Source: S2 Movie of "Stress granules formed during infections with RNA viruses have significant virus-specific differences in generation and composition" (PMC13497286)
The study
The authors use mouse fibroblasts (17Cl1 line) to study stress granules, cytosolic condensates of stalled mRNA and proteins, during infection with RNA viruses, including the coronavirus mouse hepatitis virus (MHV).

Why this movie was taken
It compares wildtype MHV with a mutant, MHV-nsp15 (H277A), whose nsp15 endonuclease, an enzyme that degrades viral double-stranded RNA, is impaired. Cells stably express G3BP1-APEX2-GFP (green), a fusion of the stress granule marker G3BP1; uneven brightness between cells can reflect expression level. Panels: top left MHV-nsp15, top right MHV wildtype (MHV wt), bottom left mock-infected, bottom right only the marker label. Infections were at an MOI of 10; HR2 peptide was added to prevent cell fusion into syncytia. DeltaVision widefield microscope with on-stage incubator; images are likely maximum projections of z-stacks. One frame every 20 min; the printed clock runs from 2 to 24 h post infection (hpi). Scale bar 20 µm.

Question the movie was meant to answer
How does the distribution of the G3BP1 reporter behave over time in each of the three conditions, and does impairing nsp15 make a difference?

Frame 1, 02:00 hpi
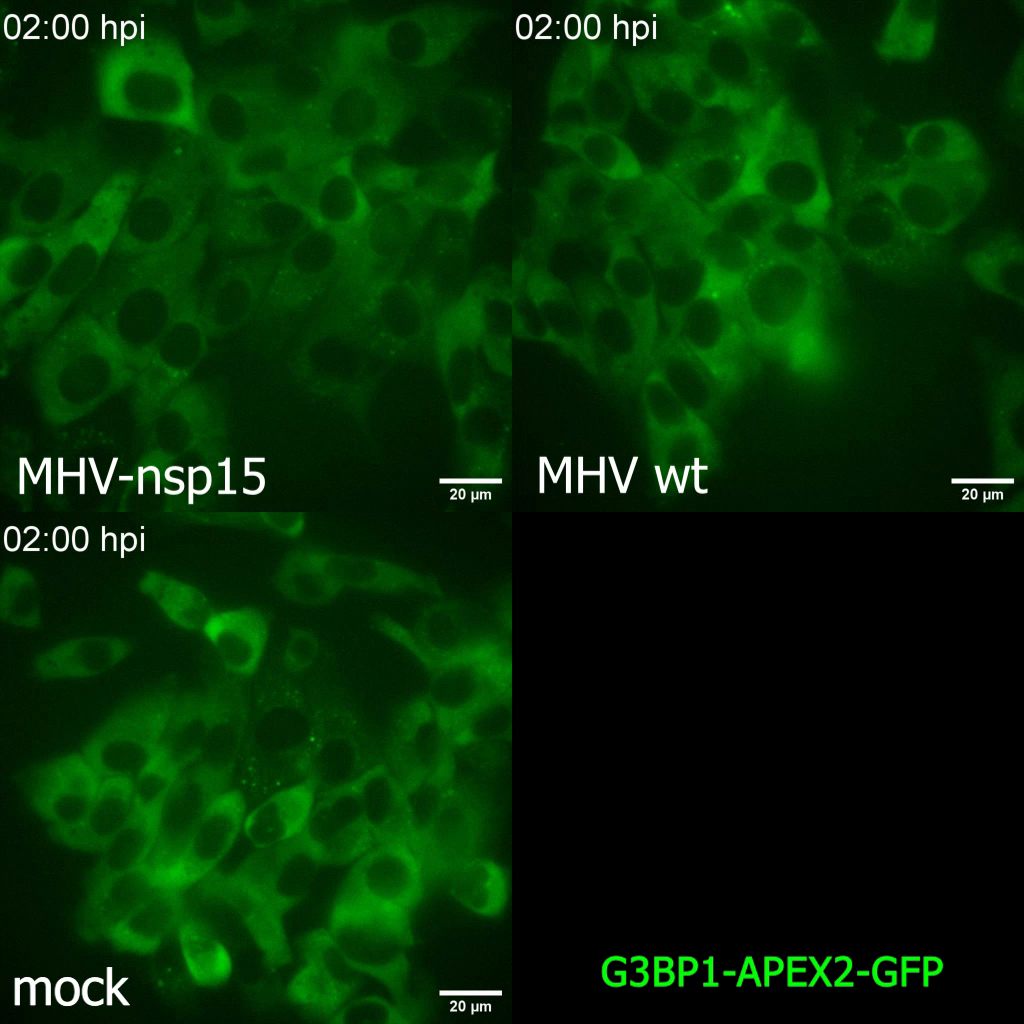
These fibroblasts keep G3BP1, an RNA-binding protein, dispersed in the cytosol while translation runs normally: in all three conditions the reporter fills the cytoplasm smoothly and leaves the nuclei dark. From other work, G3BP1 is a switch for stress granule assembly. When a sensor kinase such as PKR, which binds double-stranded RNA, phosphorylates eIF2α, initiation stalls, ribosomes run off, and the exposed mRNA binds G3BP1 and condenses with it into granules. Coronaviruses make double-stranded RNA as they replicate, but mostly shelter it within membrane compartments, and nsp15 trims what might be sensed. The experiment asks whether crippling that nuclease exposes enough RNA to trip the switch, which would move G3BP1 from the diffuse pool into bright cytosolic foci.

At 2 hpi the virus has probably only entered and begun translating its replicase, so little double-stranded RNA is expected, and neither infected population differs clearly from mock. A few cells hold tiny puncta, including a large, weakly expressing mock cell with specks scattered around its nucleus. Infection therefore cannot explain them all; they may be autofluorescent lysosomes or small basal G3BP1 assemblies. A real response should produce larger foci and draw down the surrounding diffuse signal.

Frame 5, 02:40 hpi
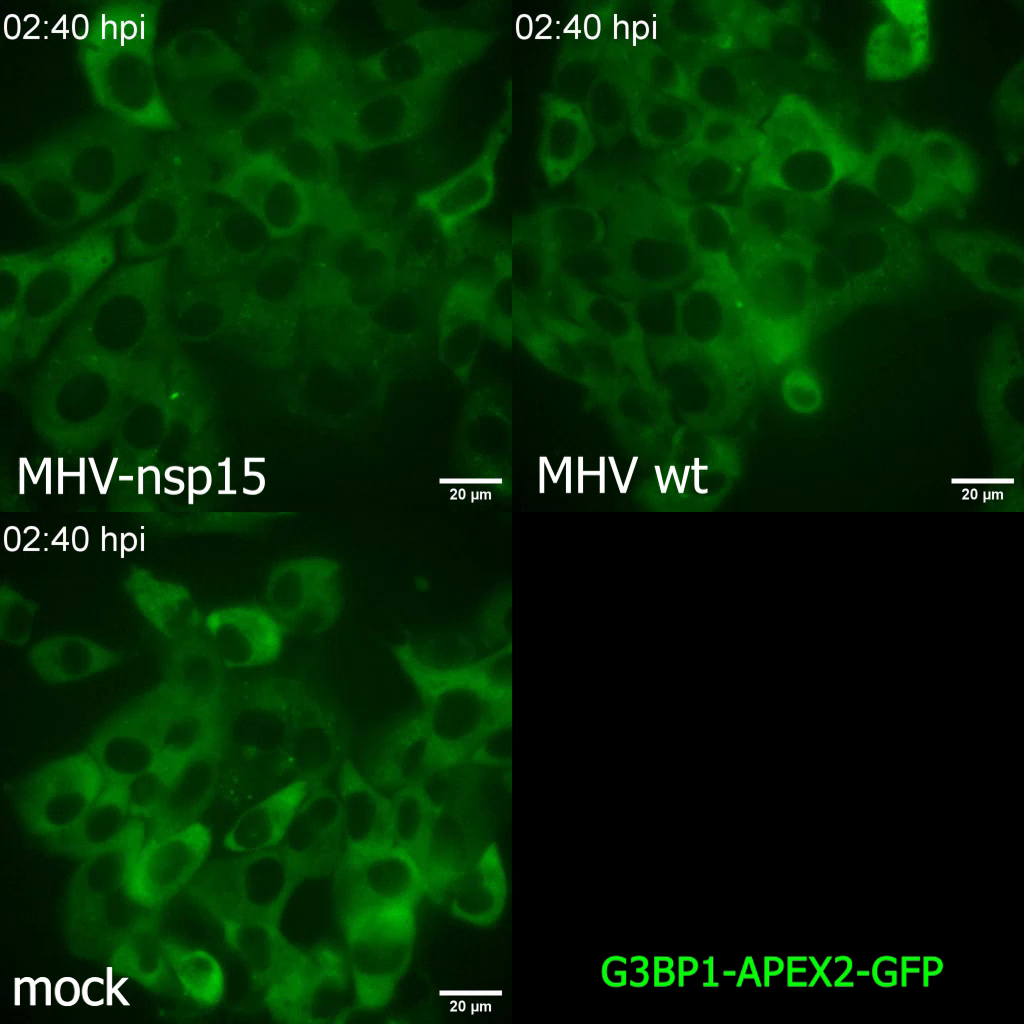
Translation is probably still running normally in all three populations, because G3BP1 stays in its dispersed pool: forty minutes on, the reporter fills the cytoplasm smoothly and no cell has gathered it into multiple large foci. The eIF2α switch has evidently not tripped in either infected population. At this stage replication has probably only begun, so even without working nsp15 there may be too little exposed double-stranded RNA for PKR to sense.

The weakly expressing mock cell keeps its specks around the nucleus, and they neither grow nor draw down the diffuse signal, which fits lysosomes or stable basal assemblies better than a stress response. One brighter speck in an MHV-nsp15 cell, where small specks already lay nearby, is likewise too isolated to count as granule assembly.

The fibroblasts themselves are active, crawling and changing shape in every condition. A small rounded cell now sits at the edge of the wildtype-infected group, perhaps loosely attached or dying; one cell cannot be blamed on the virus.

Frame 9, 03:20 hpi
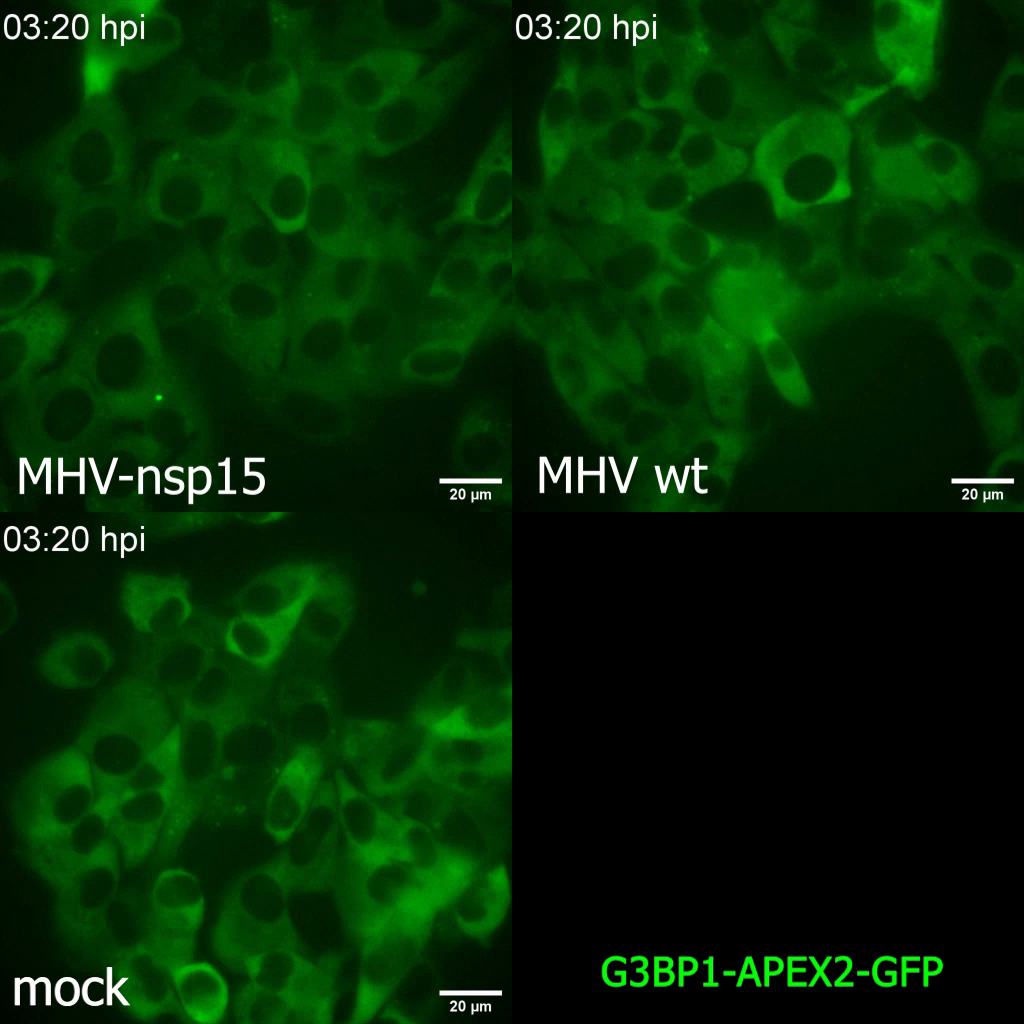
G3BP1 is still in its dispersed pool at 3 h 20 min, so neither virus has yet triggered visible stress granule assembly. In MHV-nsp15, wildtype and mock cells alike, the reporter remains smooth around dark nuclei. Once eIF2α is phosphorylated, granules typically form within tens of minutes in other work, so frames 20 min apart should catch a sustained response. Replication may be under way, but any double-stranded RNA is probably still too scarce or too well enclosed for PKR to sense, even with nsp15 impaired.

The bright speck in the MHV-nsp15 cell persists as a single compact body, without companions or loss of the surrounding diffuse signal, so it still does not look like the start of a response. The mock cell's specks are fainter, perhaps through a focus shift.

The small rounded cell beside the wildtype-infected group has stretched into a spindle with a clear nucleus, so my suggestion that it might be dying now looks wrong; it was more likely reattaching or migrating.

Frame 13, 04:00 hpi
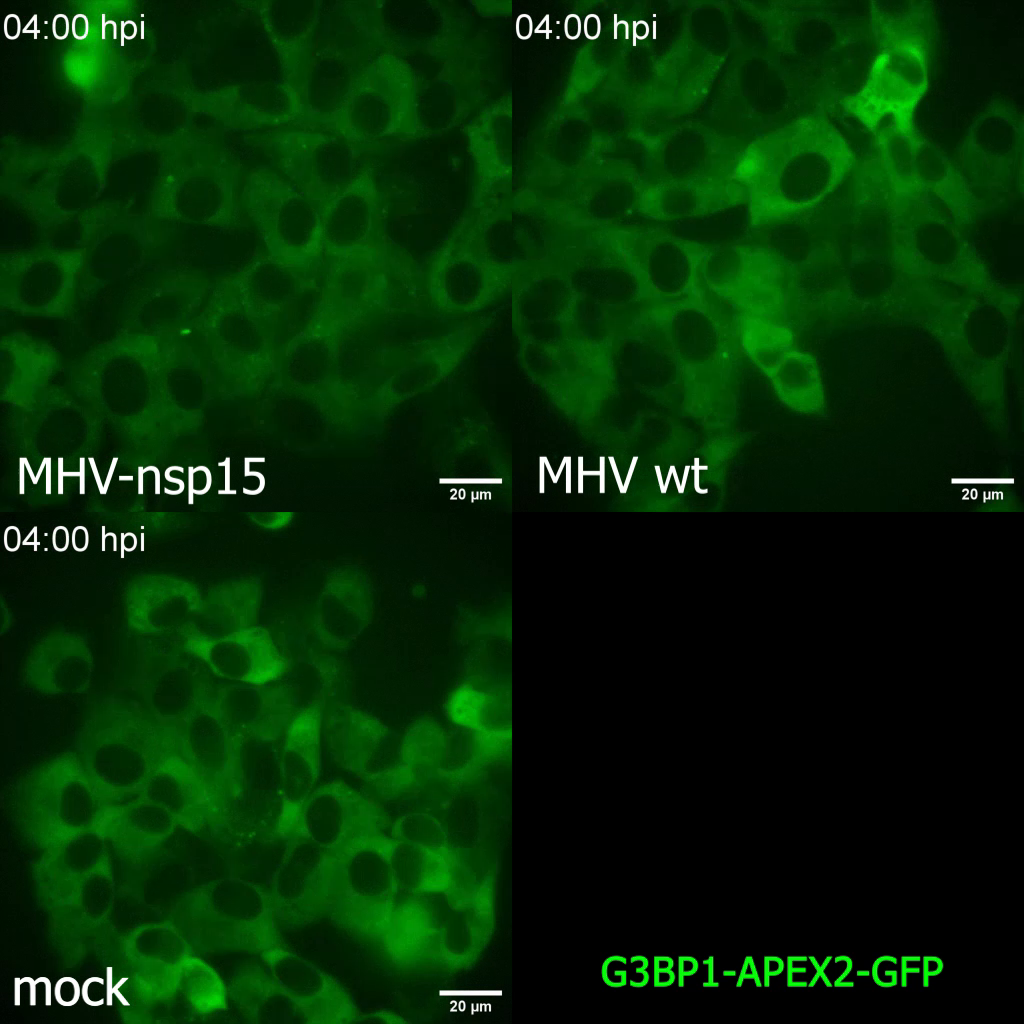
G3BP1 remains soluble in all three conditions at 4 hpi, so translation has probably not stalled enough to nucleate granules, and losing nsp15 activity still makes no visible difference. The reporter stays smooth around dark nuclei, and the few specks remain small and sparse.

The bright speck in the MHV-nsp15 cells seems to persist, displaced and slightly elongated, but it gains no companions and the surrounding cytosol does not dim. A similar lone speck lies among the wildtype-infected cells. The mock cell's perinuclear specks are clear again, supporting a focus shift rather than disassembly as the reason they faded.

One strongly expressing wildtype-infected cell now has lacy cytoplasm, with rounded dark gaps beside its nucleus. These are regions that exclude G3BP1, probably vacuoles, so they are the opposite of granules; in a single cell they could reflect stress, fluid uptake or infection. Its neighbours keep moving and changing shape, as do mock cells, so infection has not visibly halted motility.

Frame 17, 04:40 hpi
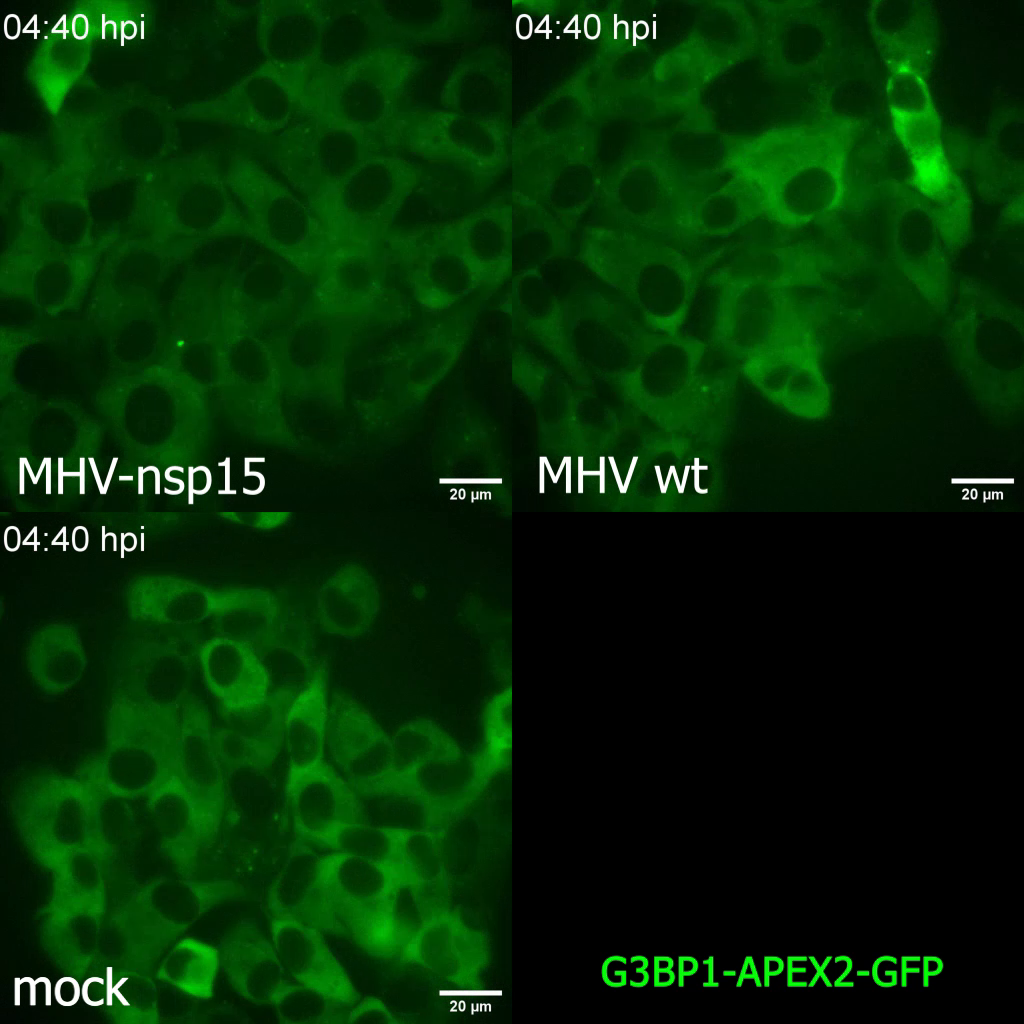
Most cells still hold G3BP1 in its soluble pool at 4 h 40 min, so any translational stall in either infected population remains below what widespread granule assembly requires. The reporter stays smooth around dark nuclei, and MHV-nsp15 cells still do not differ from wildtype-infected or mock cells. The lone specks in both infected groups drift a little without multiplying, and the mock cell keeps its perinuclear cluster.

The strongly expressing wildtype-infected cell that looked lacy is the exception to watch. It stretched into a narrow column within 20 min, and its many small gaps have given way to one paler, rounded area beside the nucleus. At the same time G3BP1 has gathered into a bright cap against one pole of the nucleus, clear at 04:20 and brighter at 04:40, with a few puncta beside it. This could be the first local condensation in the field, or merely cytoplasm squeezed against the nucleus as the cell narrows; the rest of its cytosol has not dimmed.

At the margin of the gap, two nuclei now sit side by side within bright cytoplasm; with HR2 peptide present, two overlapping cells are likelier than fusion, since two small cells already abutted there.

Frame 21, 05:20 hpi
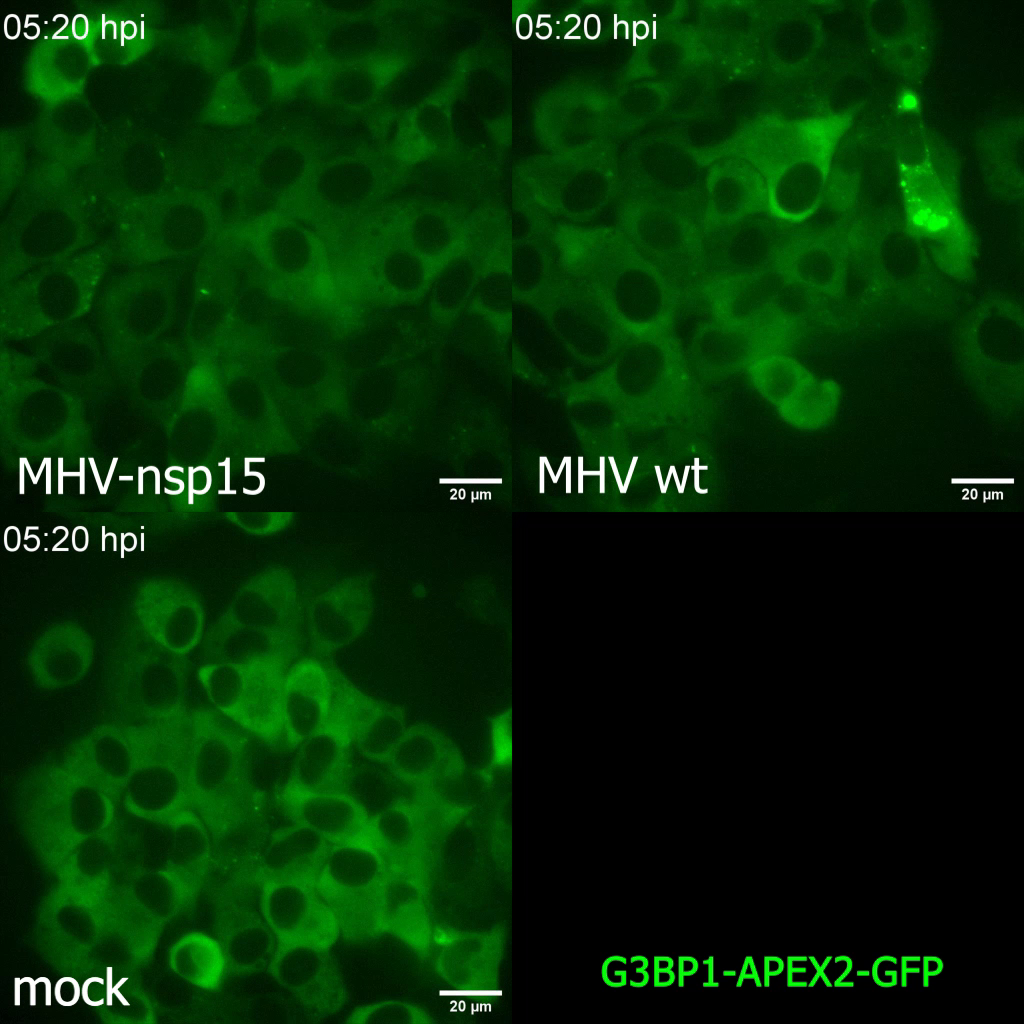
G3BP1 has begun to condense in a few infected cells, while mock cells keep it soluble. The clearest case is the strongly expressing wildtype-infected cell that was lacy earlier. By 05:00 the bright cap at one pole of its nucleus has broken up into several distinct bodies, with smaller foci along one side, while the rest of its cytosol is still bright and smooth. At 05:20 a single large round body sits at that pole, a cluster of large bodies fills the other end, small puncta lie between, and the cytosol around its nucleus has dimmed. This stepwise drawdown over about 40 min fits recruitment from the diffuse pool. G3BP1 overexpression can drive granule assembly on its own in other work (PMC13036192), so this cell may simply tip first; collapse or aggregation in a dying cell is also possible, given its odd shape.

Elsewhere, clusters of fine puncta mark a few dimmer wildtype-infected cells, and one MHV-nsp15 cell is peppered with them beside its nucleus. These could be early granules following eIF2α phosphorylation, but they are small and their cytosol has not clearly dimmed. Most infected cells remain smooth, so impaired nsp15 shows no advantage yet.

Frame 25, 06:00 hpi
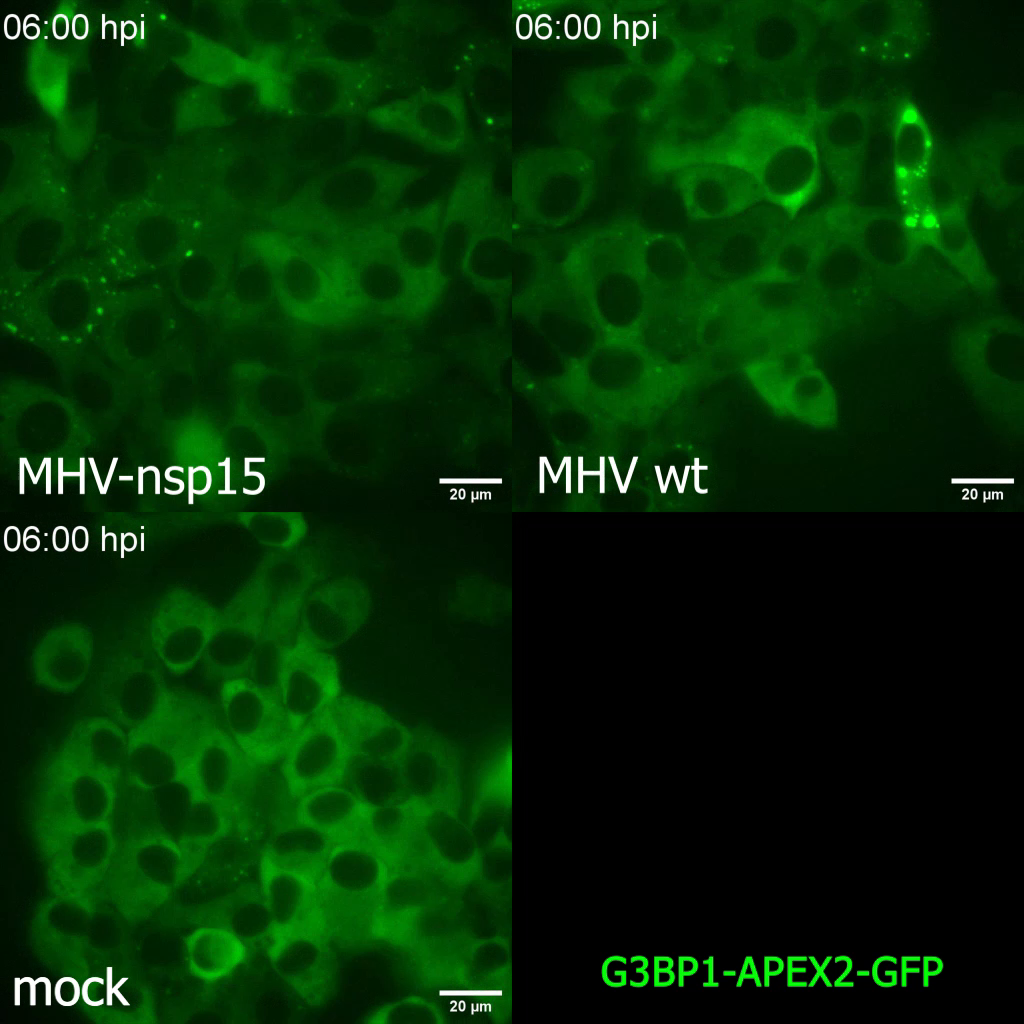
More cells are now condensing G3BP1, and the spread is clearer in the MHV-nsp15 population. The MHV-nsp15 cell that held fine puncta at 05:20 has bigger, brighter foci by 05:40, and at 06:00 they ring its nucleus. A neighbouring cell and several near the field's edges now carry foci too. Growth in size and number fits stress granules forming as initiation stalls, probably because PKR senses double-stranded RNA that the impaired nuclease leaves intact. Cells switch at different times, perhaps because viral RNA load or PKR level varies.

Wildtype virus does not prevent this entirely: a dim cell's foci have brightened, and the strongly expressing cell now holds fewer, rounder bodies around a clear nucleus, as expected if liquid-like condensates fuse. That cell has stayed intact for 40 min, which makes outright collapse less likely. Mock cells remain diffuse, with only the familiar weak specks, so the response tracks infection. An nsp15 effect is suggested, but few cells have responded.

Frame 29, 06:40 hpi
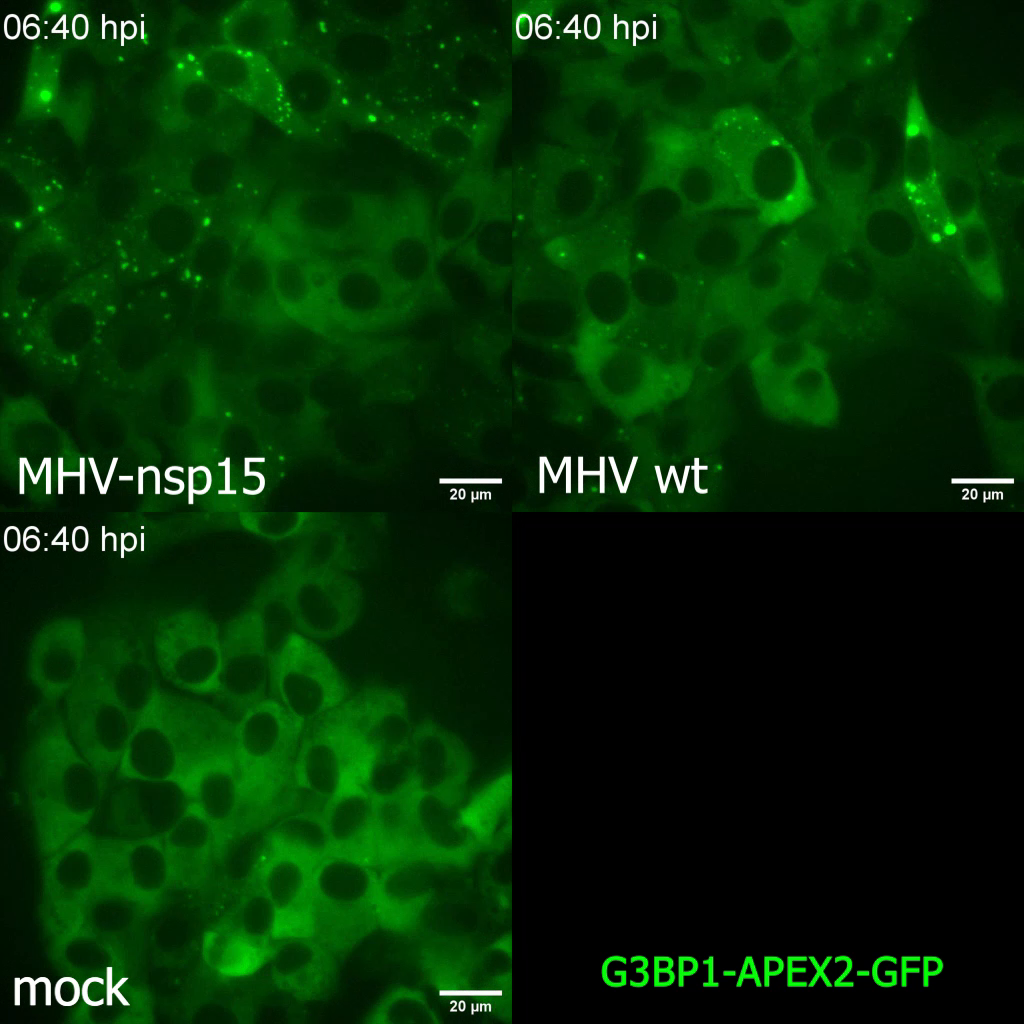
Stress granule assembly is now spreading through the MHV-nsp15 population, with several more cells tipping within 40 min. One fairly bright cell was still smooth at 06:20, yet by 06:40 it holds many distinct foci around its nucleus. Its neighbours have gained foci too, and the first responders keep theirs, so the trigger is sustained. This fits continued eIF2α phosphorylation as double-stranded RNA builds up, though neither is measured here. A central group of MHV-nsp15 cells remains diffuse, perhaps with lower viral load or less PKR.

In wildtype infection, a second strongly expressing cell develops many fine puncta on one side of its nucleus but keeps much G3BP1 diffuse. The first responder retains its large bodies while stretching into a spindle, so it is clearly alive. High expression may help, but cannot suffice: the bright cell beside the gap and bright mock cells stay smooth, while dim MHV-nsp15 cells respond. The nsp15 difference therefore looks stronger.

